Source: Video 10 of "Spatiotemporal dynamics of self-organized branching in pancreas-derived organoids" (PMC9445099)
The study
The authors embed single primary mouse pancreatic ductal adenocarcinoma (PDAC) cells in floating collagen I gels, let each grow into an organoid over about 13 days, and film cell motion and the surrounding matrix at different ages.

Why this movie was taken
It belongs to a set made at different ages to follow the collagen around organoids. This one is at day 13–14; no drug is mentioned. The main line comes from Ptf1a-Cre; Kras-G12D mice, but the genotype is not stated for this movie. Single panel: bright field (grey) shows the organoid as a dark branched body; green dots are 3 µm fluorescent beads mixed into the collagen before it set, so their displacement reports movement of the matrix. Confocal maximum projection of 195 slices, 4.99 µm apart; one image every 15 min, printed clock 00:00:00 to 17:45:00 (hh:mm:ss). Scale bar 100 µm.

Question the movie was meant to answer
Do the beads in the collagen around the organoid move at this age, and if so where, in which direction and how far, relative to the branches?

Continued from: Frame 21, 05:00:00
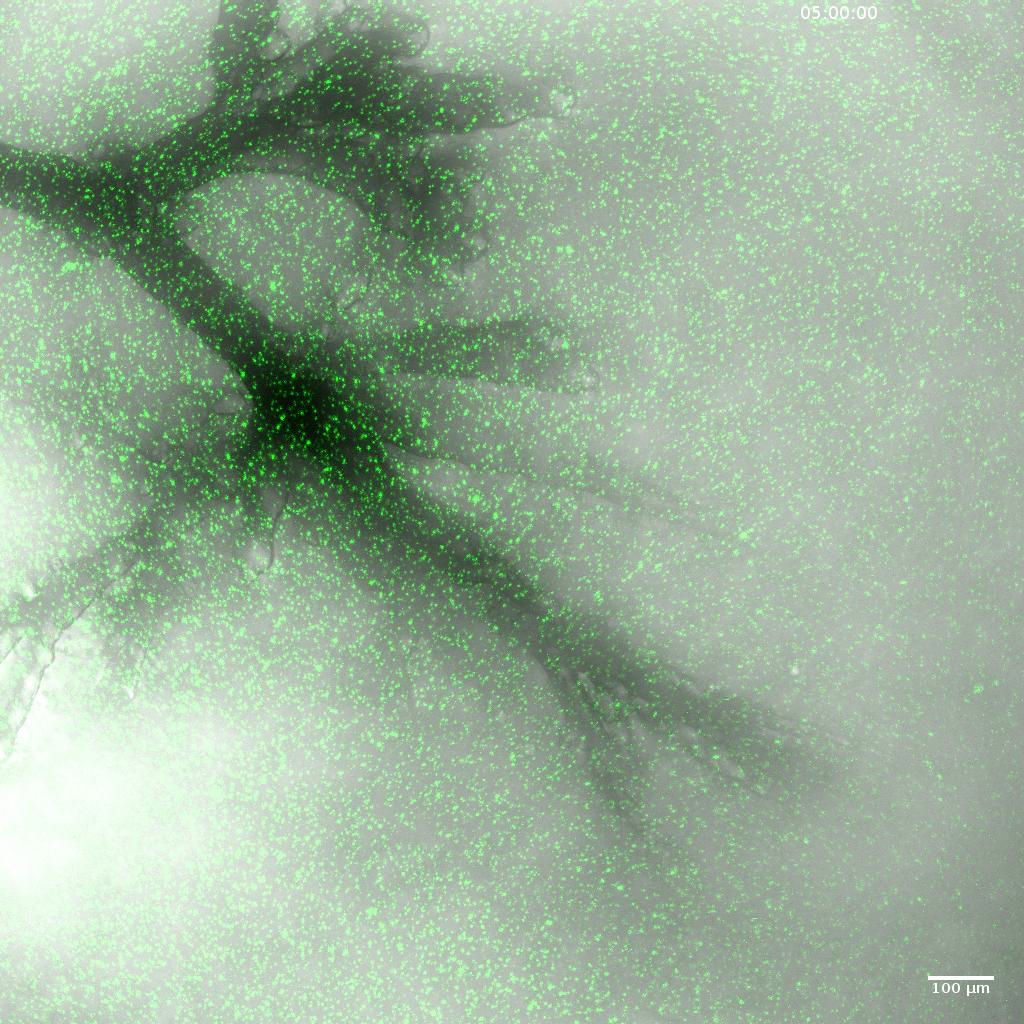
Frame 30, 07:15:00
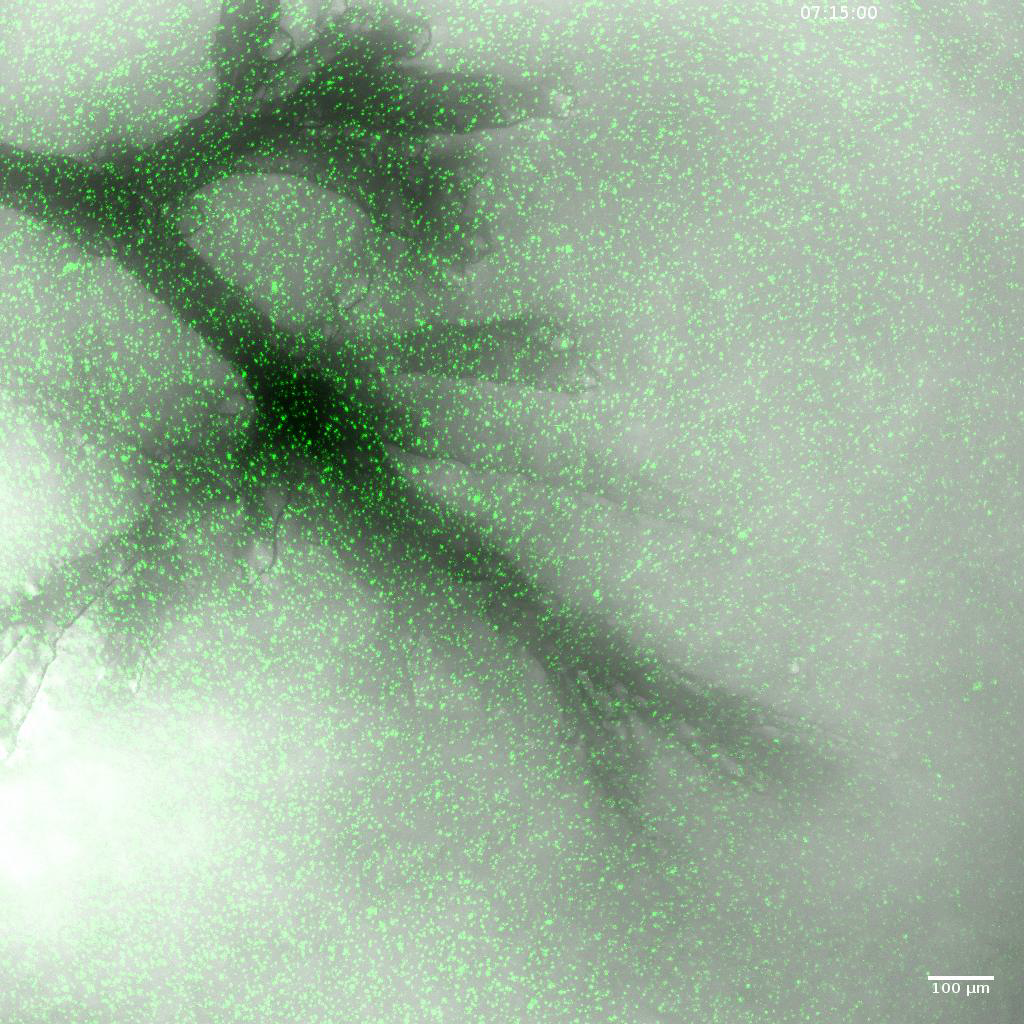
The organoid's collagen keeps creeping inward very slowly, because beads on opposite sides shift toward each other. Over these 2¼ hours, a cluster in the matrix beside the trunk moves about 2.5 µm toward it, while clusters beyond the right-hand arms and lower fork move about 2–4 µm back toward the organoid's body. A slide of the gel would not produce opposing motion, so this strengthens the contraction seen at 04:45. Shortening is about 0.3% along the trunk-to-distal direction and 0.2% across it, at much the same pace as before; a gel that was merely relaxing would be expected to slow.

Weak, sustained actomyosin tension passed to the fibres through integrins would fit, but neither is labelled. Beads in the enclosed pocket move with the junction and do not gather at its margins, so no single arm stands out as the source. The main branches keep their width, and no fork tip advances. The spur on the lower-left arm draws back about another 10 µm relative to nearby beads, so at least one thin projection is retracting while the thick arms hold their place.

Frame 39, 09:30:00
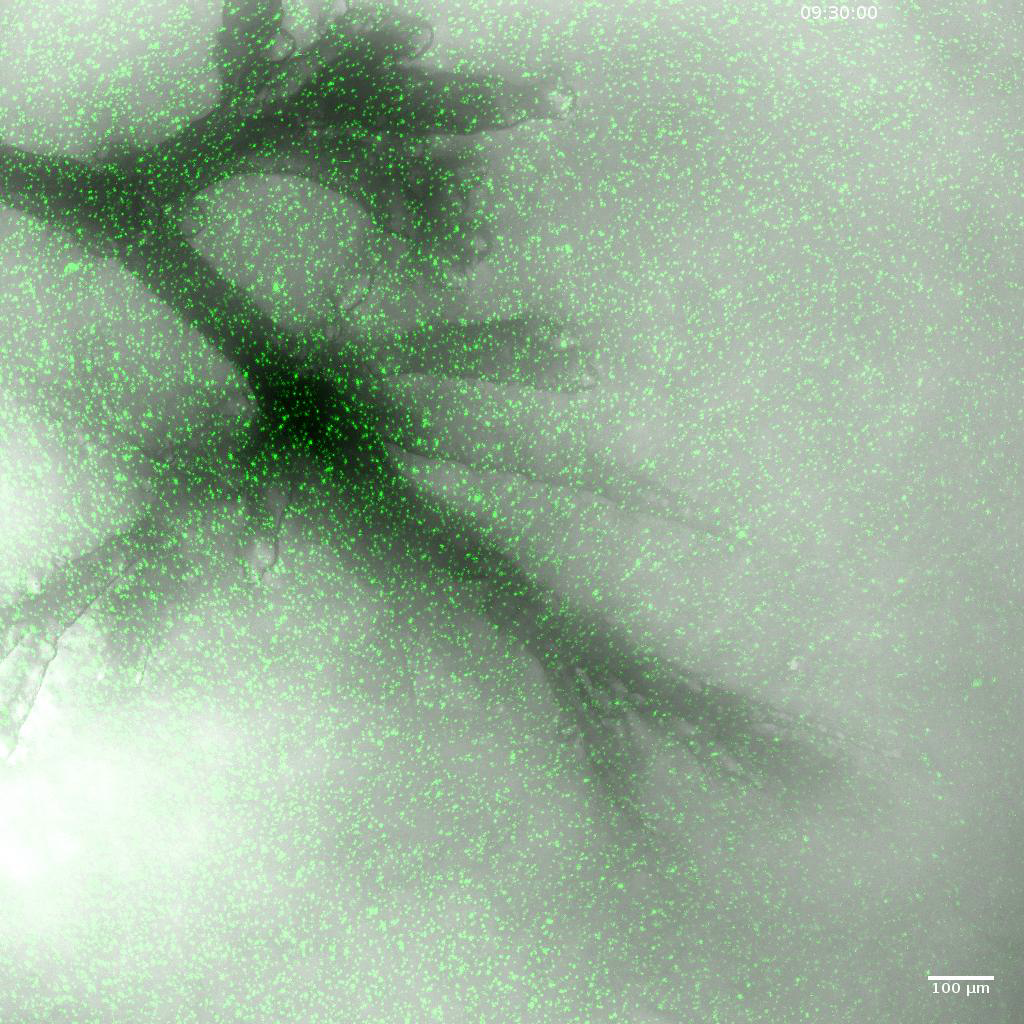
The organoid and its collagen continue the same very slow inward creep at an unchanged pace, which makes a sustained contraction of the network more likely than a slide or a relaxing gel. The bead cluster in the matrix beside the trunk moves another 2–3 µm toward it, and beads over the thick junction and in the enclosed pocket move the same way by a similar amount. Clusters beyond the slender arm and the lower fork move about 3 µm in the opposite sense, back toward the organoid's body, so the two sides of the tree approach each other.

Beads in the enclosed pocket travel as a group without marked crowding against any one margin, and the trunk and main arms keep their width, so the pull appears spread over the whole structure. Weak actomyosin tension with slowly yielding collagen would explain this, although passive relaxation is not excluded. The spur on the lower-left arm retracts about another 10 µm through the beads around it, keeping a pace of about 4 µm per hour. The slender arm neither lengthens nor shortens measurably.

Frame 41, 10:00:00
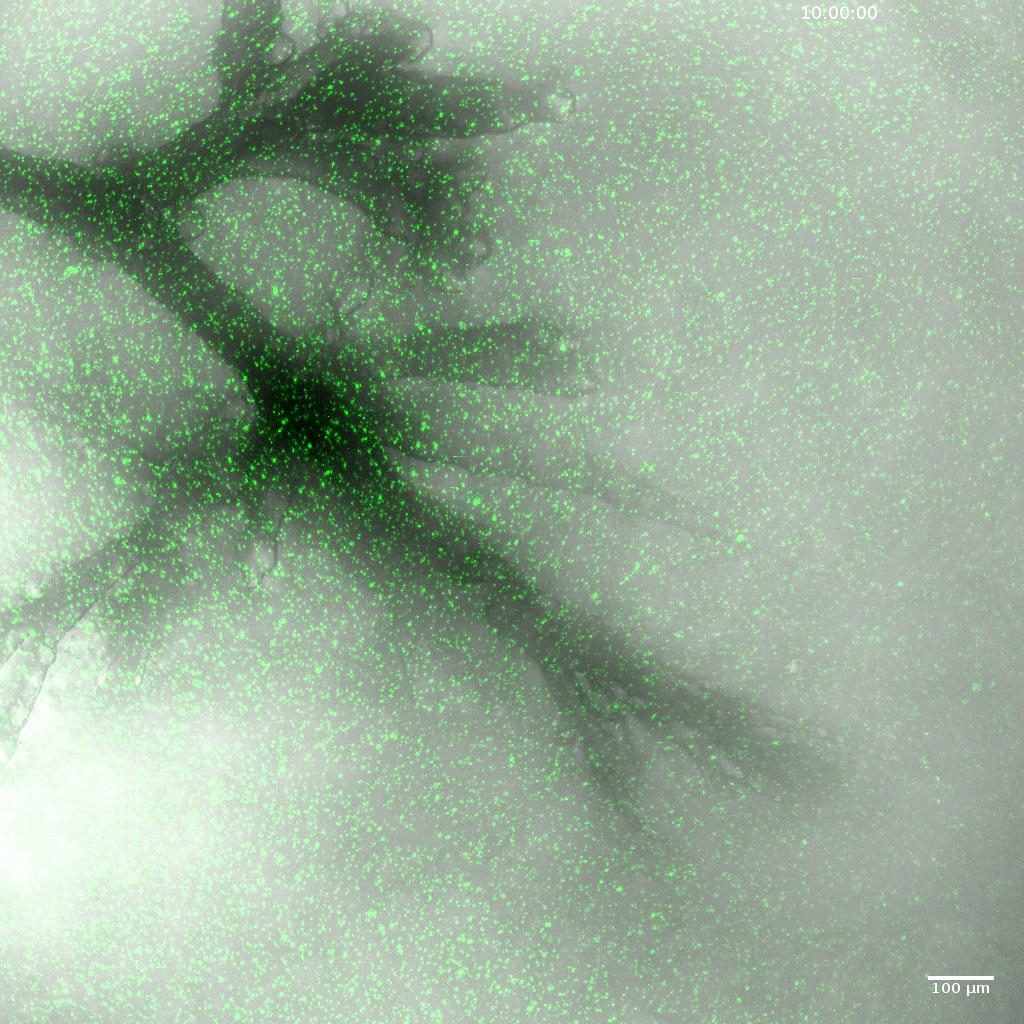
The organoid and its surrounding collagen shift together as one piece, so this is a small slide of the floating gel or a stage offset, not traction or expansion by the branches. The trunk, the rims of the enclosed pocket, the right-hand tips and beads on every side all move the same way, roughly from the upper branches toward the lower fork. About 7 µm of this happens in the first 15 minutes, and about 1 µm is then given back, leaving 5–6 µm. Such an abrupt, shared step is unlike slow actomyosin contraction.

Beads far below the organoid move away from its main body with everything else, and distances between beads stay the same to within a few hundredths of a percent. The step therefore neither adds to nor undoes the inward creep seen up to 09:30, which would be barely resolvable in half an hour. The retracting spur on the lower-left arm is carried along too. The streaked fork ends soften slightly without local bead displacement, probably as focus or contrast changes, and no tip visibly advances.

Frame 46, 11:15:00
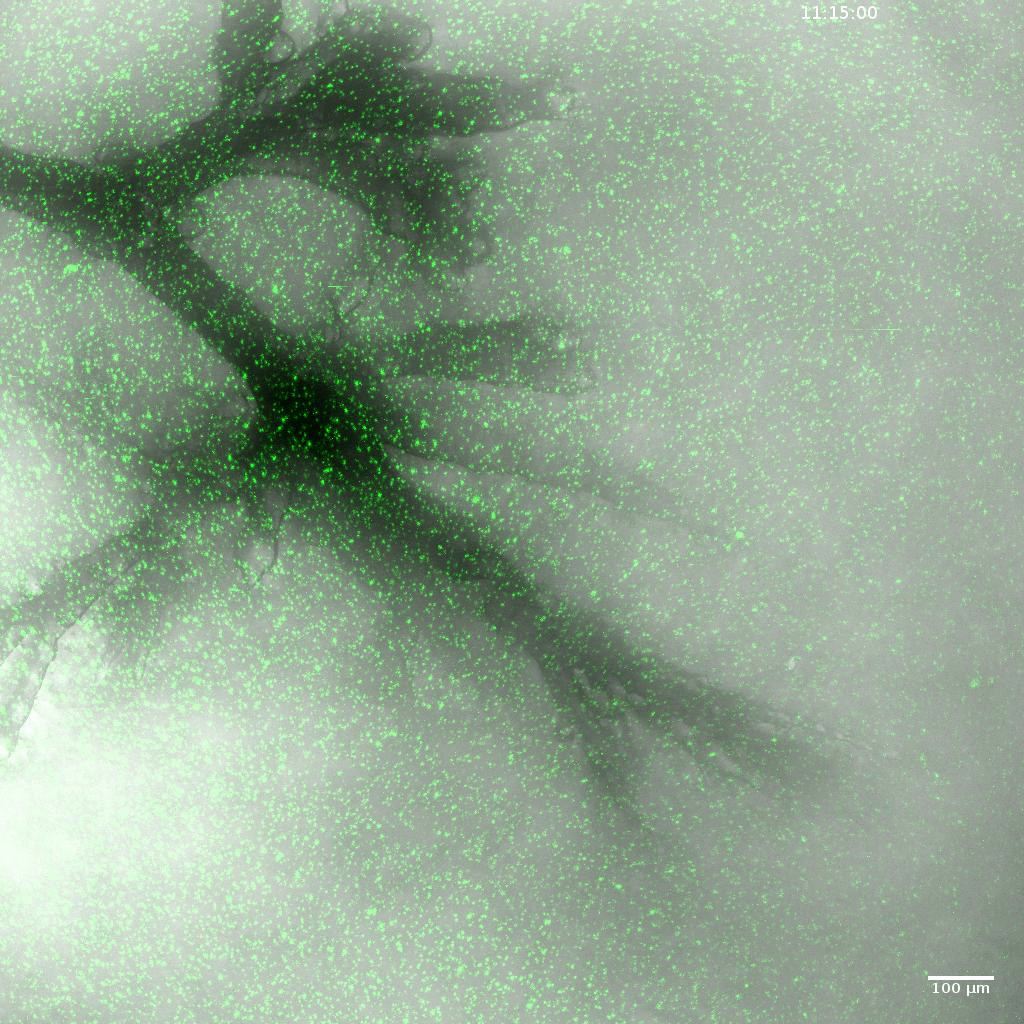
The organoid and its collagen slide together again, this time back toward the upper branches, largely undoing the shared step seen at 10:00. Most of the return is spread over the first 45 minutes, as a floating gel or stage easing back would do. Beads beside the trunk, along the lower branch and beyond the right-hand arms all shift about 3–5 µm in nearly the same direction, and the trunk and pocket rim go with them.

Beads beyond the slender arm and lower fork move 1–2 µm more toward the organoid than those near the trunk. That difference amounts to a shortening of 0.1–0.2%, so the slow inward creep continues underneath the slide at much its earlier pace. The pocket keeps its shape, and no arm gathers beads along its own side, so the pull still looks distributed. The spur on the lower-left arm has drawn back about another 10 µm relative to the matrix and its bright, probably rounded tip is now almost lost, either absorbed into the arm or out of view. The bud's rounded outline weakens without distinct local bead motion, so focus is likelier than growth.

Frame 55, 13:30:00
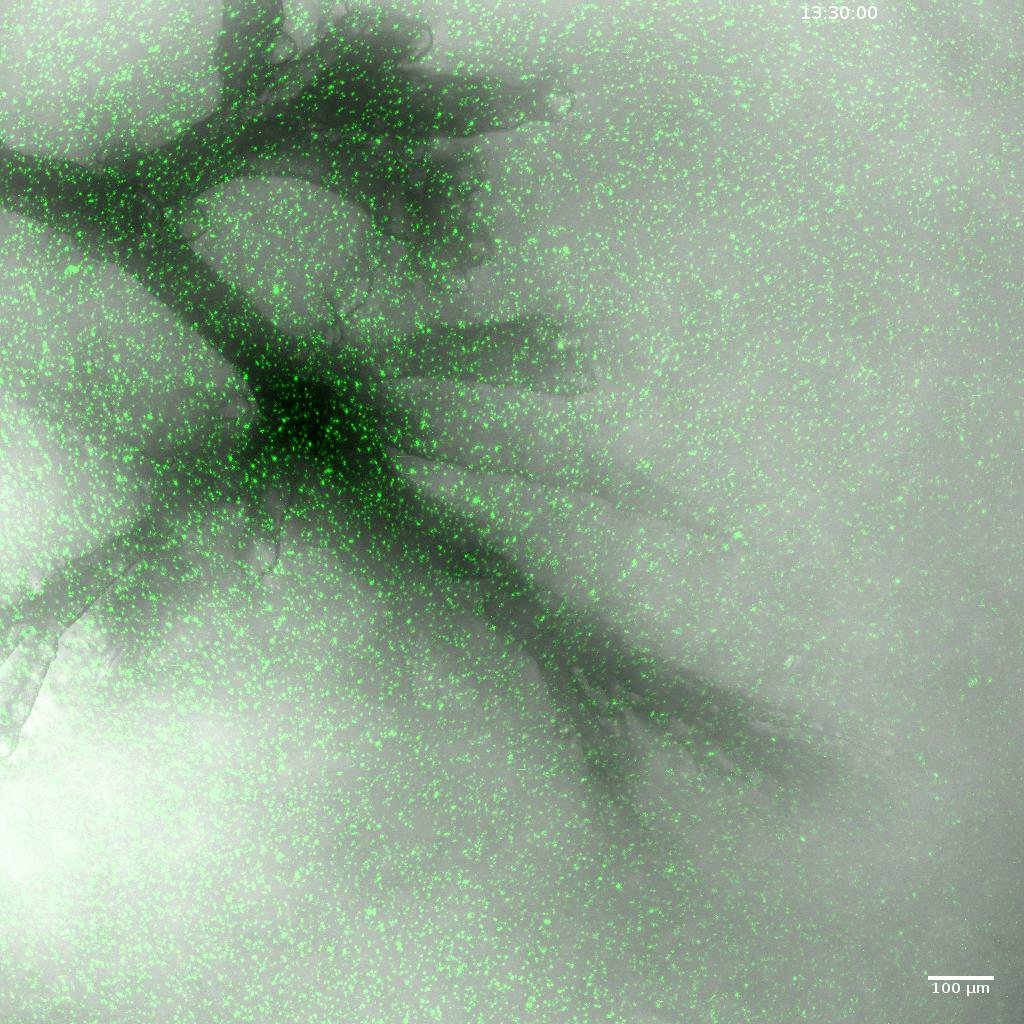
The organoid and its collagen keep drawing together over these 2¼ hours, now without any shared step like those at 10:00 and 11:15. Beads beside the trunk, over the thick junction and in the enclosed pocket move about 1–2 µm toward the distal branches, while those beyond the right-hand arms and the slender arm move about 2–3 µm the opposite way, toward the organoid's body. Movement from both sides toward the tree cannot be a slide. Shortening is about 0.2% along the trunk-to-distal direction, at nearly the rate seen earlier.

Weak actomyosin traction carried through the fibres is the likeliest cause, because the pace has not decayed as passive relaxation of the gel should; nothing here reports tension directly. The pocket's rim and the main arms keep their shape, and their neighbouring beads neither crowd in nor spread out, so the pull is shared across the network. The bright-tipped spur can no longer be followed on the lower-left arm. Some rounded tips change in sharpness without local bead displacement, which favours focus over protrusion. These mature branches show no measurable invasion here.

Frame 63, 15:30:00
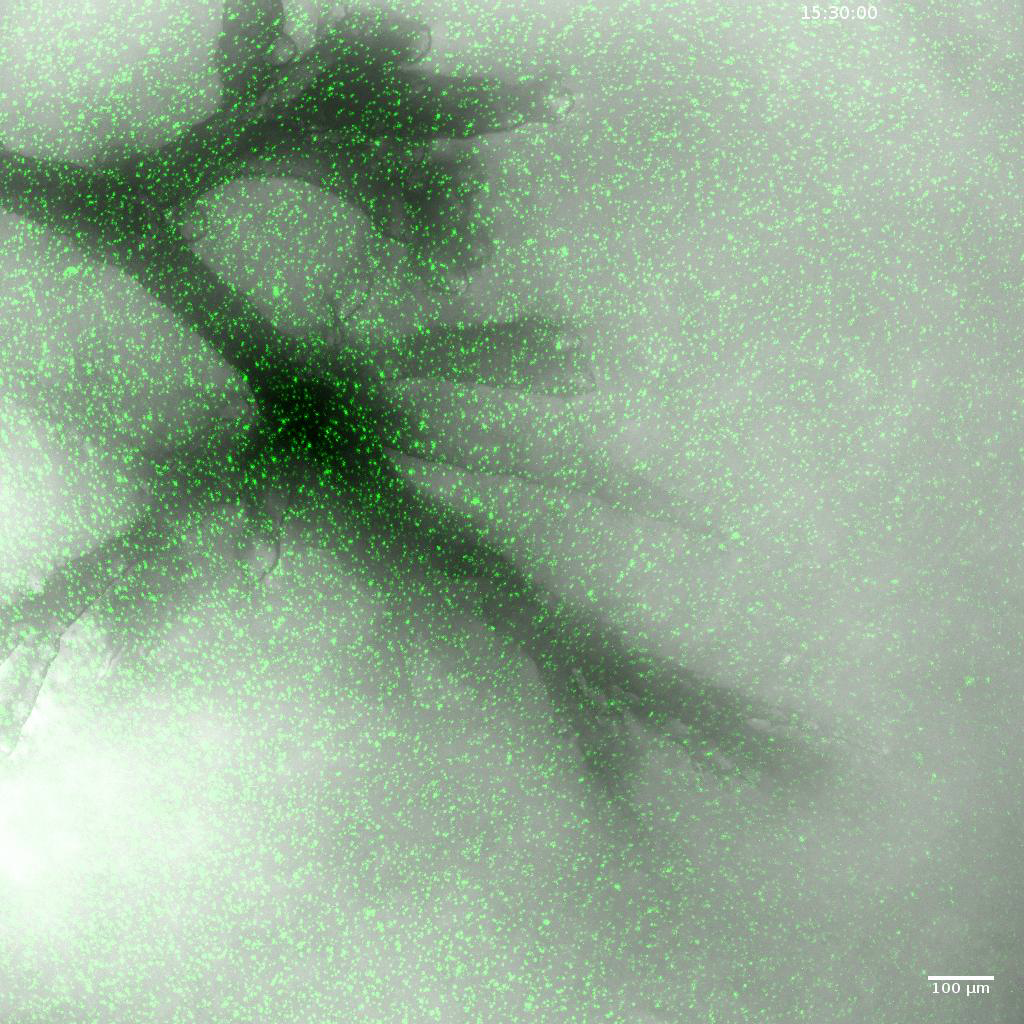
The organoid's collagen continues its graded inward movement over these two hours, supporting the slow network contraction seen earlier. Beads beyond the right-hand arms move about 3–4 µm toward the organoid's body, those near the slender arm's end about 4–5 µm and those beyond the lower fork about 5 µm, whereas those beside the trunk and over the junction shift less than 2 µm. A rigid slide of the gel would carry near and far beads equally. The extra shortening is about 0.3% along the trunk-to-distal direction and 0.2% across it, slightly faster than in the previous interval.

Weak actomyosin tension carried through integrins and slowly yielding fibres could draw matrix in like this; passive relaxation or tilt explains a pace that does not slow less well. The pull is not localised to any arm: beads in the enclosed pocket neither crowd nor spread, and the branches keep their width. The lower fork's fine outlines move a few micrometres back toward its branching point, slightly more than the beads beside them, so they show no invasion and perhaps a slight drawing back.

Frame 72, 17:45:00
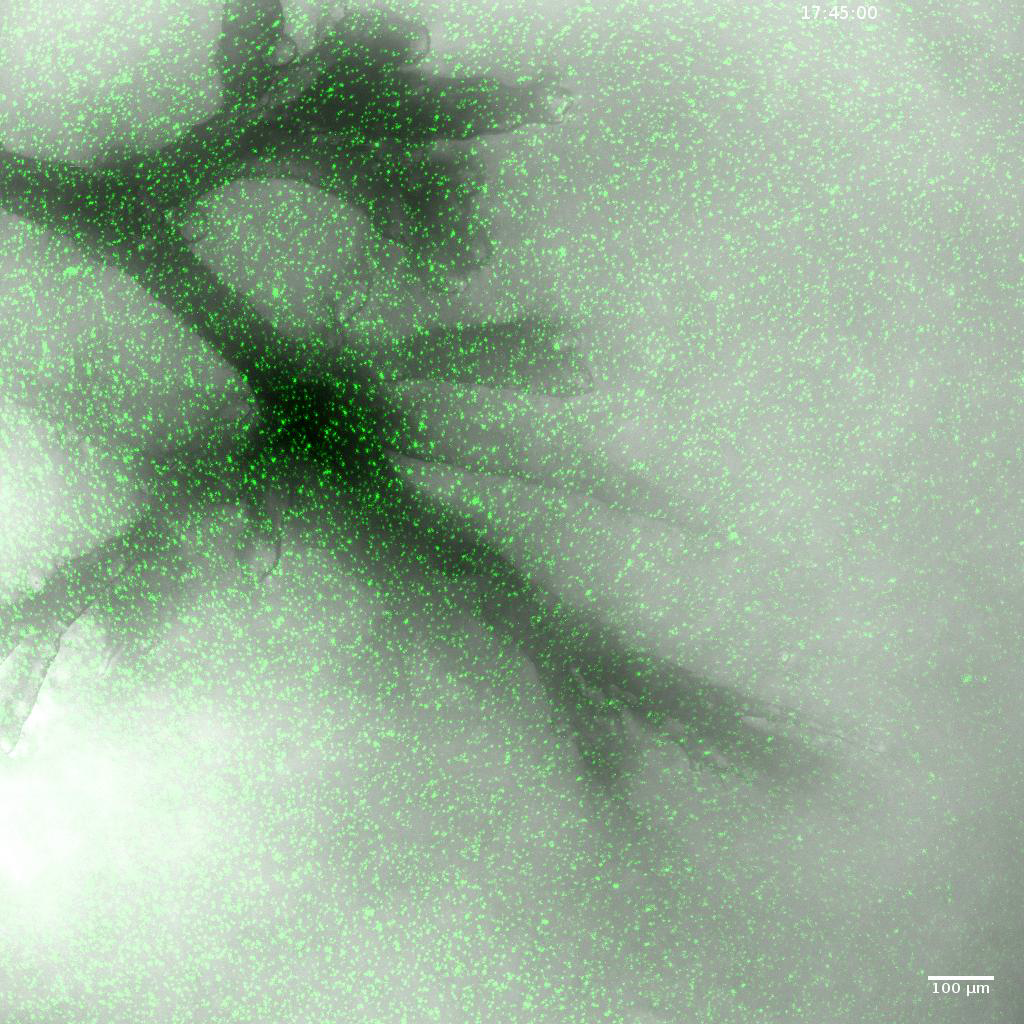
The organoid and its collagen end the movie still drawing together. Over these 2¼ hours, beads beyond the right-hand arms and near the slender arm's end move about 4–5 µm toward the organoid's body, and those below the lower fork about 2–3 µm, while beads beside the trunk, over the thick junction and in the enclosed pocket stay within about 2 µm. The shortening, nearly 0.4% along the trunk-to-distal direction, is as fast as in any earlier interval of this length. The graded movement at 15:30 has therefore continued.

Across the movie, the largest single displacement was the early shared slide. Beneath it runs a slow, steady convergence on the organoid that adds up to tens of micrometres for the distal matrix. Cells in these mature arms probably keep pulling on the collagen through actomyosin tension, since a settling or relaxing gel should slow down, although tension is not labelled. No branch measurably advances or widens, and fine outlines in the lower fork and lower-left arm lie slightly farther back in the matrix than at the start.

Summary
This pancreatic cancer organoid is a multicellular tree whose cells probably share actomyosin tension through junctions and pass it to collagen through integrins, although none of these is labelled. By day 13–14 its trunk and main arms are established and keep their width. From 00:00 to about 01:30, organoid and gel slid together by roughly 20 µm, then almost stopped, as a settling floating gel would. An abrupt shared step of about 7 µm before 10:00 was largely undone by 11:15.

Beneath these slides, tissue and matrix drew together steadily. Between 02:30 and 17:45, beads beyond the right-hand arms and the slender arm's end moved about 19–23 µm inward, and those beside the trunk about 9 µm toward the junction. The field shortened by about 1.9% along the trunk-to-distal direction and 1.1% across it, at roughly 0.1% per hour without slowing. No tip clearly invaded. A thin spur on the lower-left arm retracted instead.

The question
The movie answers most of it. Beads move toward the organoid from every side, converging near the thick junction. Relative to that junction, inward displacement grows with distance to about 18 µm some 600–750 µm away on the distal side, then levels off; beads beside the trunk move about 6 µm and those below the lower fork about 16 µm. The collagen in and just beyond the right-hand half of the tree is compacted most, by about 5% in projected area, while the far matrix is mostly carried along with little compaction. No outward pushing is visible. A rigid slide cannot explain this, and a steady pace over 15 hours argues against passive settling. In the study's day 7–9 movie, a floating gel shows almost no net convergence from about 8 to 20 hours, then 0.2–0.3% per hour later, so drawing-in is not an automatic result of filming such a gel. Depth is collapsed and there is no cell-free gel or drug here, so active traction is likely but not proved.

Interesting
1. The spur on the lower-left arm draws its bright tip back by about 40 µm relative to nearby beads from 01:00 to 11:15, about 4 µm per hour, then is lost. Fine outlines in the lower fork also lie about 20 µm farther back in the matrix by the end. Thin projections may retract as branches mature. In related organoids, raising contractility makes thin branches retract along paths already carved in the collagen (PMC11269295). Confidence is good for the spur's motion, moderate for true retraction, because spur and beads may lie at different depths. Image labelled tip cells and fibres in three dimensions.

2. Contraction is spread over the network rather than centred on tips, and is concentrated where the branches are dense. Linked fibres could carry tension from many cells outward; pancreatic cancer organoids are known to shrink collagen droplets (PMC12366776), and in mammary organoids disrupting actin lets beads move back (PMC8115695). Confidence is high for the pattern, moderate for the cause. Compare cell-free gels, add a myosin inhibitor, and cut a branch or the collagen with a laser to measure recoil.

3. The upper right-hand tip moves inward by about 9 µm from 02:30 to 17:45, while beads beside it move about 13 µm. The tip therefore roughly follows its matrix, with invasion stalled, perhaps because its cells stay anchored to the fibres. Confidence is moderate, since the two differ by only a few micrometres. Track labelled tip cells and beads together, with and without integrin blockade.

